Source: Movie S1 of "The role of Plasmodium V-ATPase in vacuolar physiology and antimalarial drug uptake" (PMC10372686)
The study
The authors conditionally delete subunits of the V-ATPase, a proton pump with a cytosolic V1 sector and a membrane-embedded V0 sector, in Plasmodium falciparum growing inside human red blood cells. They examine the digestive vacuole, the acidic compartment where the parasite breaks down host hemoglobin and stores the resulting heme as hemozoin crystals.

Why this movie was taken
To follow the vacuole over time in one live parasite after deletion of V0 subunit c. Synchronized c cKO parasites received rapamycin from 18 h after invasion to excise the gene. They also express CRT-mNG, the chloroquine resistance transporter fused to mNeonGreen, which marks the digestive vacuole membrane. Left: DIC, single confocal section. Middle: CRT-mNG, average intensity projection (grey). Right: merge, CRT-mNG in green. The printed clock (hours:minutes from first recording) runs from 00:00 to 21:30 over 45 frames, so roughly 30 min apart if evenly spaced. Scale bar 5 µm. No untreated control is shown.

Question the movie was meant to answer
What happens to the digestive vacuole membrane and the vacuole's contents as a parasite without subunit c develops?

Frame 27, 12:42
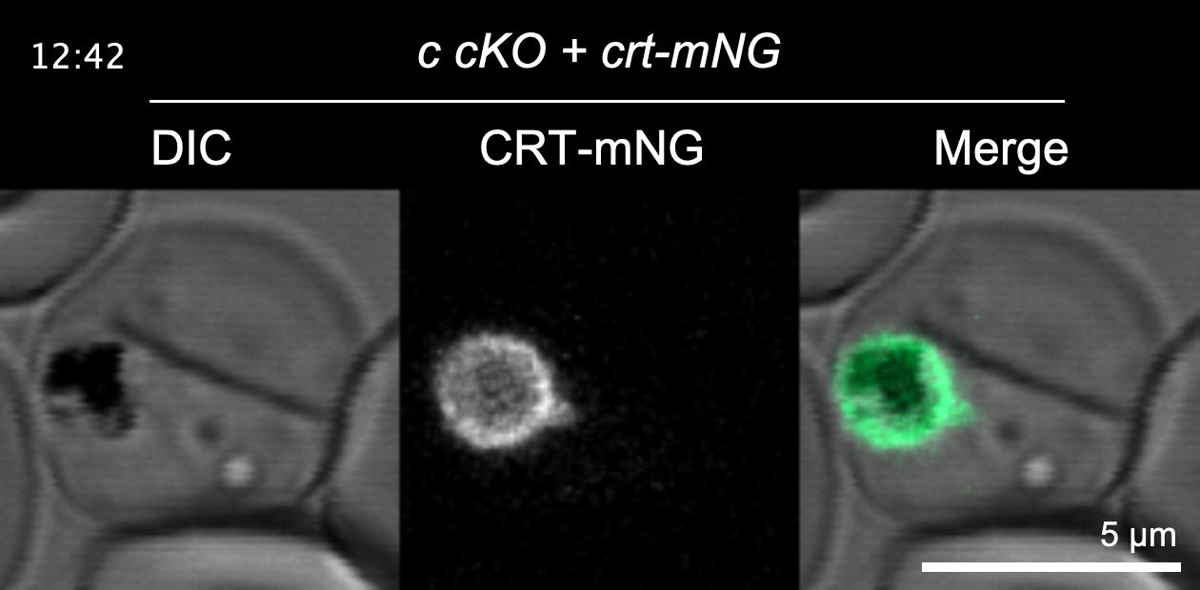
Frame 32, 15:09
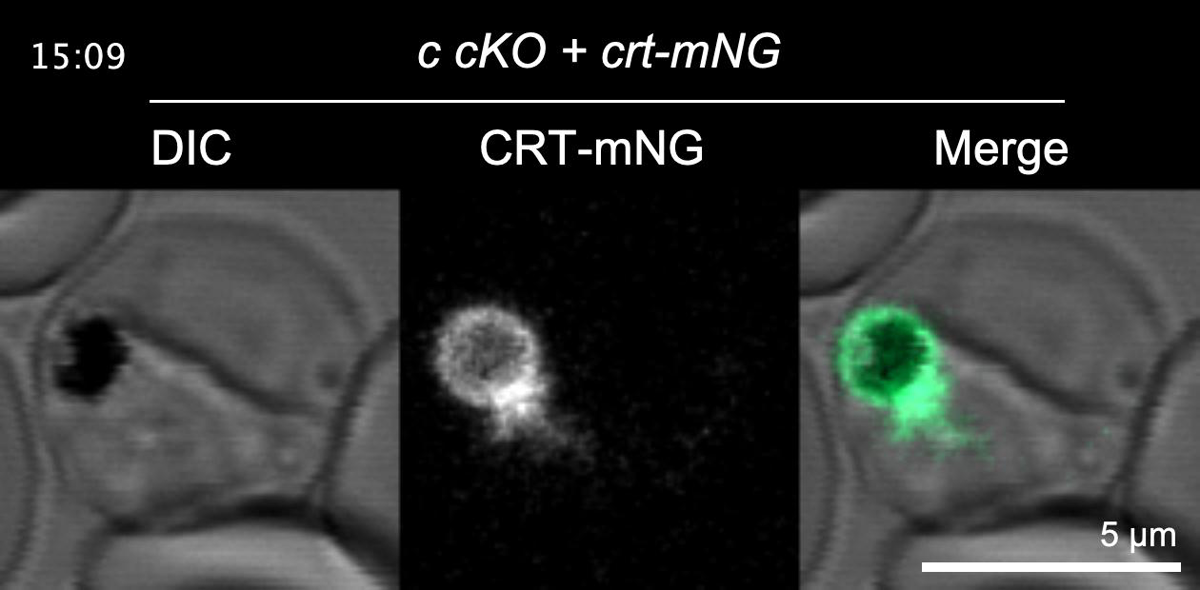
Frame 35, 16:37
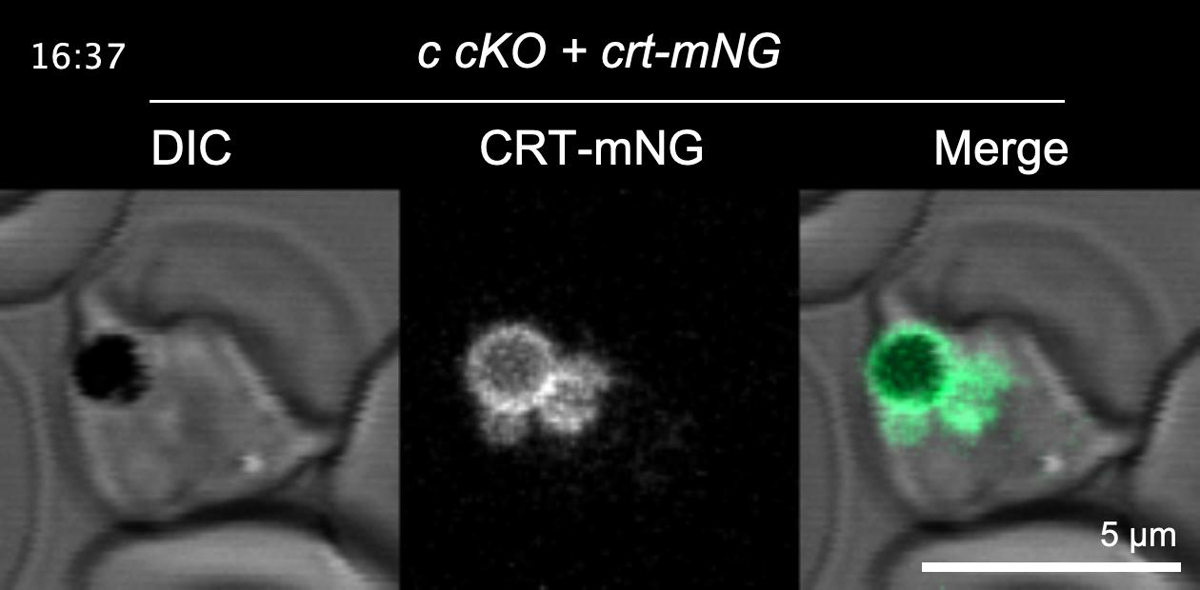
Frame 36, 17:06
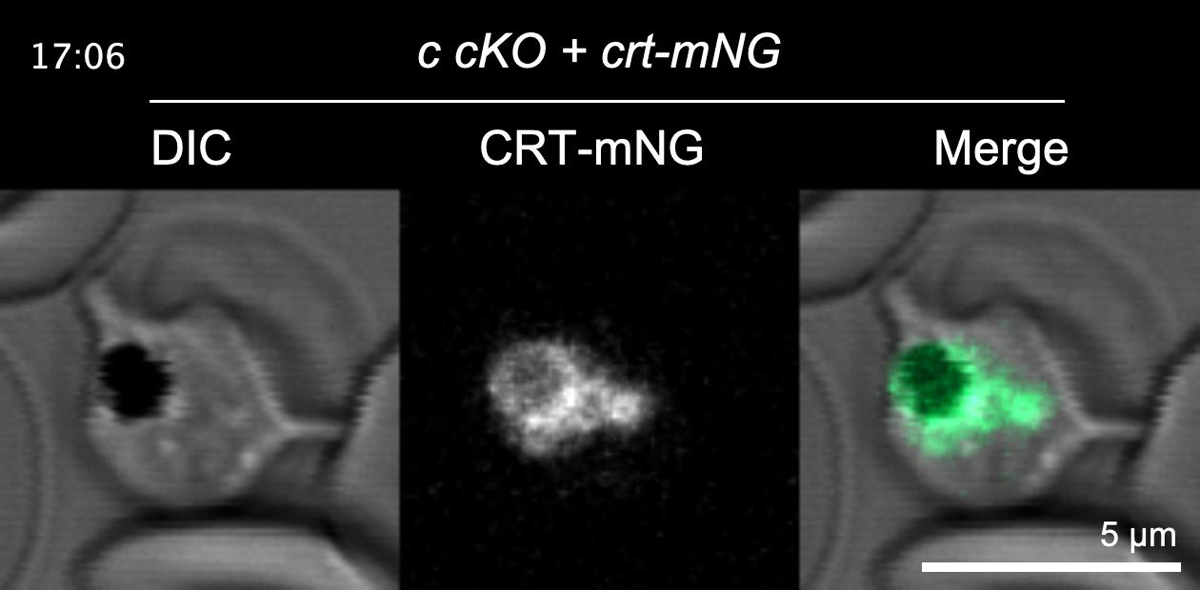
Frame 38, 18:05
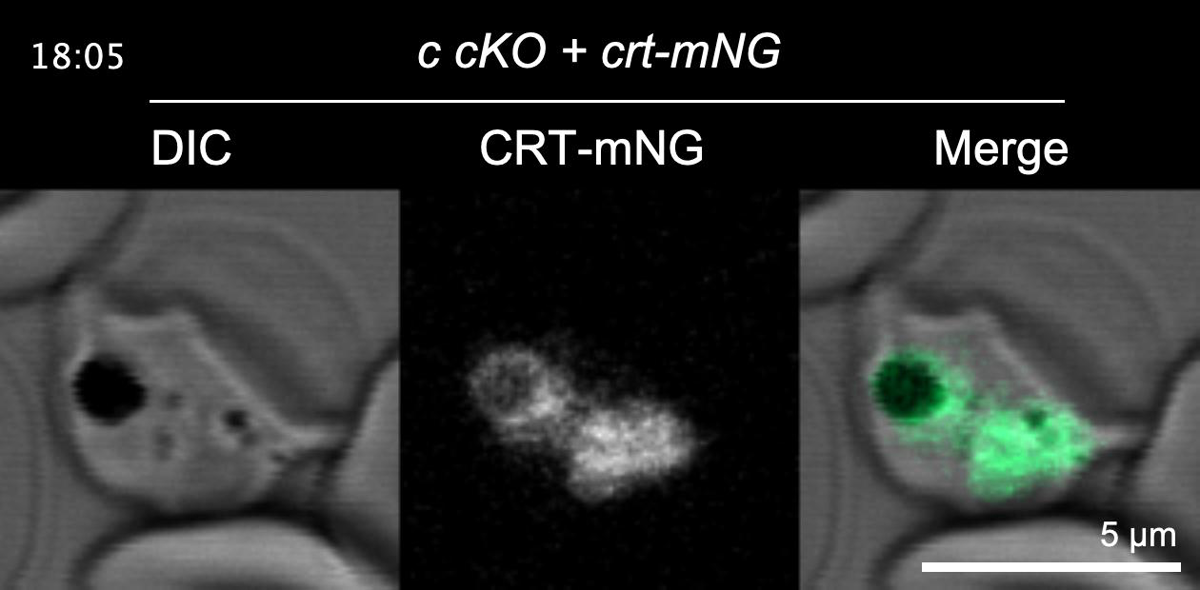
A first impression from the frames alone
The vacuole loses volume around its crystals while staying round and without visible bulk leakage, and the crystals jam. Seen: the CRT-mNG sphere narrows from about 2.2 to about 1.4 µm over roughly 6 h. Hemozoin, which changed arrangement in nearly every earlier frame, becomes one fixed black mass from about 15-16 h. Its outline goes from jagged (15:09-17:06) to a smooth disc (19:04 on). Known: crystals normally tumble in the fluid lumen of a live vacuole. Inference: the lumen loses fluid through a sealed membrane, or through outgoing fragments, until the crystals jam. Fission could then be a result of membrane becoming surplus to the volume, not its cause. The order is the puzzle: swelling first, then deflation.

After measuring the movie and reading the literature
Parasite's digestive sac shrinks onto its crystal load
In the one filmed malaria parasite losing part of a proton pump, the digestive sac shrinks over about five hours onto its dark crystals while its membrane spills to one side and breaks up; the authors already described this collapse, and the movie cannot show whether the crystals stop moving or whether fluid loss causes the break-up.

Two things the finding needs could not be shown. Crystal arrest is untestable here, and the order of shrinkage and membrane exit came out unresolved. Everything below concerns one vacuole in one parasite, with no control movie.

The malaria parasite digests hemoglobin in a single vacuole filled with hemozoin crystals. The gene for V0 subunit c was deleted and the membrane marked with CRT-mNG. The first reader saw the vacuole deflate around crystals that then jammed.

The deflation is real. The ring grows from 1.35 to about 1.9 µm, then narrows to 1.36 µm by frame 36 and 1.26 by frame 38, far beyond baseline scatter. Total membrane signal does not decline, so bleaching is not the cause. Hemozoin comes to fill the ring. But the vacuole does not stay round: at 14:10 it is angular and dented. Nor does it keep everything: dark granules appear outside it from about 17:36-18:05.

Jamming fails its test. Mask overlap between frames rises to 0.89, but masks turned at random overlap just as well. A compact, black-clipped disc looks the same whether or not it turns, and edge jitter gave no usable signal.

The early 'swelling' looks like growth: its maximum, about 4.2 µm2, does not exceed control vacuoles in Fig. 3C.

A membrane budget adds a little. Up to frame 37 the signal kept by the shrinking body roughly tracks its surface. If area is conserved, spherical daughters cannot hold the lost volume, and at least about 27-29% must go. Against this, signal and area shares part at frame 38 (0.28 against 0.46), so the assumption then fails. The bound also says nothing about cause. Shrinkage begins at frame 27.5 (range 26.5-29.0) and membrane excess at 28.5 (27.5-30.0). That overlap neither supports nor excludes fission as a consequence of deflation.

The central result is already in print. The source says the membrane 'collapsed around the hemozoin crystals', then agglomerated on one side, protruded and separated; Fig. 4K shows this cell. Supplementary Figs. S7 and S8 give no vacuole size over time. The later PfATG18 paper reports fission without lysis, hemozoin-containing fragments, and the same effect of V0 interference. Yeast shows the same V0/V1 contrast.

What remains new is a set of measurements from one cell and an untested idea about order. A lumen dye imaged every minute, in V0-deleted, V1-deleted and untreated parasites, would decide it.

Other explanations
1. Fission or failed lobe refusion drives the shrinkage. For: transient lobes long before (f2, f14, f17, f24-27; a check and supplied sheets), lobe fission-fusion is the paper's own suggestion, and onset ranges overlap. Against: the point estimate for shrinkage is one frame earlier, which is weak. About 55%.
2. Lumen only divided among fragments, no net volume loss. For: constant surface density fails at f38, and granules do leave. Against: the area bound at f34-37. About 20%.
3. Late-stage compaction or decline of a dying parasite. For: no control movie; angular parasite with thin processes at f35-38; c-deficient parasites arrest as trophozoites, ending as a condensed form at 46 h when induced early (Fig. S8D). Against: DMSO examples keep one round vacuole (Fig. 4G), and nearly all DMSO schizonts of the subunit B line have motile hemozoin (Fig. 3B). About 25% as main cause (not exclusive of the others).
4. Lysis. Against: PM2-mNG localization shows no permeabilization, but in subunit a mutants (Fig. 4C). About 5%.
5. 'Swelling first' as a puzzle: the maximum outer diameter gives about 4.2 µm2, slightly below the DMSO schizont mean near 5 µm2 read by eye from Fig. 3C, so it is probably ordinary growth (about 80%); the paper says subunit a loss does not swell the vacuole.

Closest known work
Nearest: PMC10372686 (source; opened). Same cell, same collapse and same sequence. Left as new: measured diameters, overlapping onset times and a conditional volume bound, from one cell.
PMC13645220 (PfATG18; passages and discussion opened): vacuole fission without lysis; hemozoin-containing fragments averaging 0.35 fL (11 fragments in 1 reconstructed parasite); 'collapsed DV'; V0 interference phenocopies it. Different gene; no deflation time course in the passages read.
PMC4929563 (yeast; passages opened): V0 a-subunit loss fragments vacuoles, V1 loss leaves a large one, salt fragments wild-type vacuoles. Different organism, no crystals.
PMC8794586 (review; passages opened): osmotic swelling of the digestive vacuole under drugs, the opposite direction.

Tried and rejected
Hemozoin overlap between frames as a motion readout: equals a random-rotation null. Line-to-line edge jitter as a sub-second motion readout: no larger than on red-cell edges in most frames, often left-right correlated, no positive case. Shrinkage-before-exit from the in-ring signal: my first reading favored it, but the aperture included the side crescent; the onset test gives overlapping ranges (27.5 against 28.5), so it is withdrawn. Side-asymmetry onset was too noisy because of earlier lobes (26.0, range 21.5-29.0). First circle fit failed on several late frames and was replaced. Membrane bound after f37: dropped, signal and area shares disagree. Searches gave no closer match.

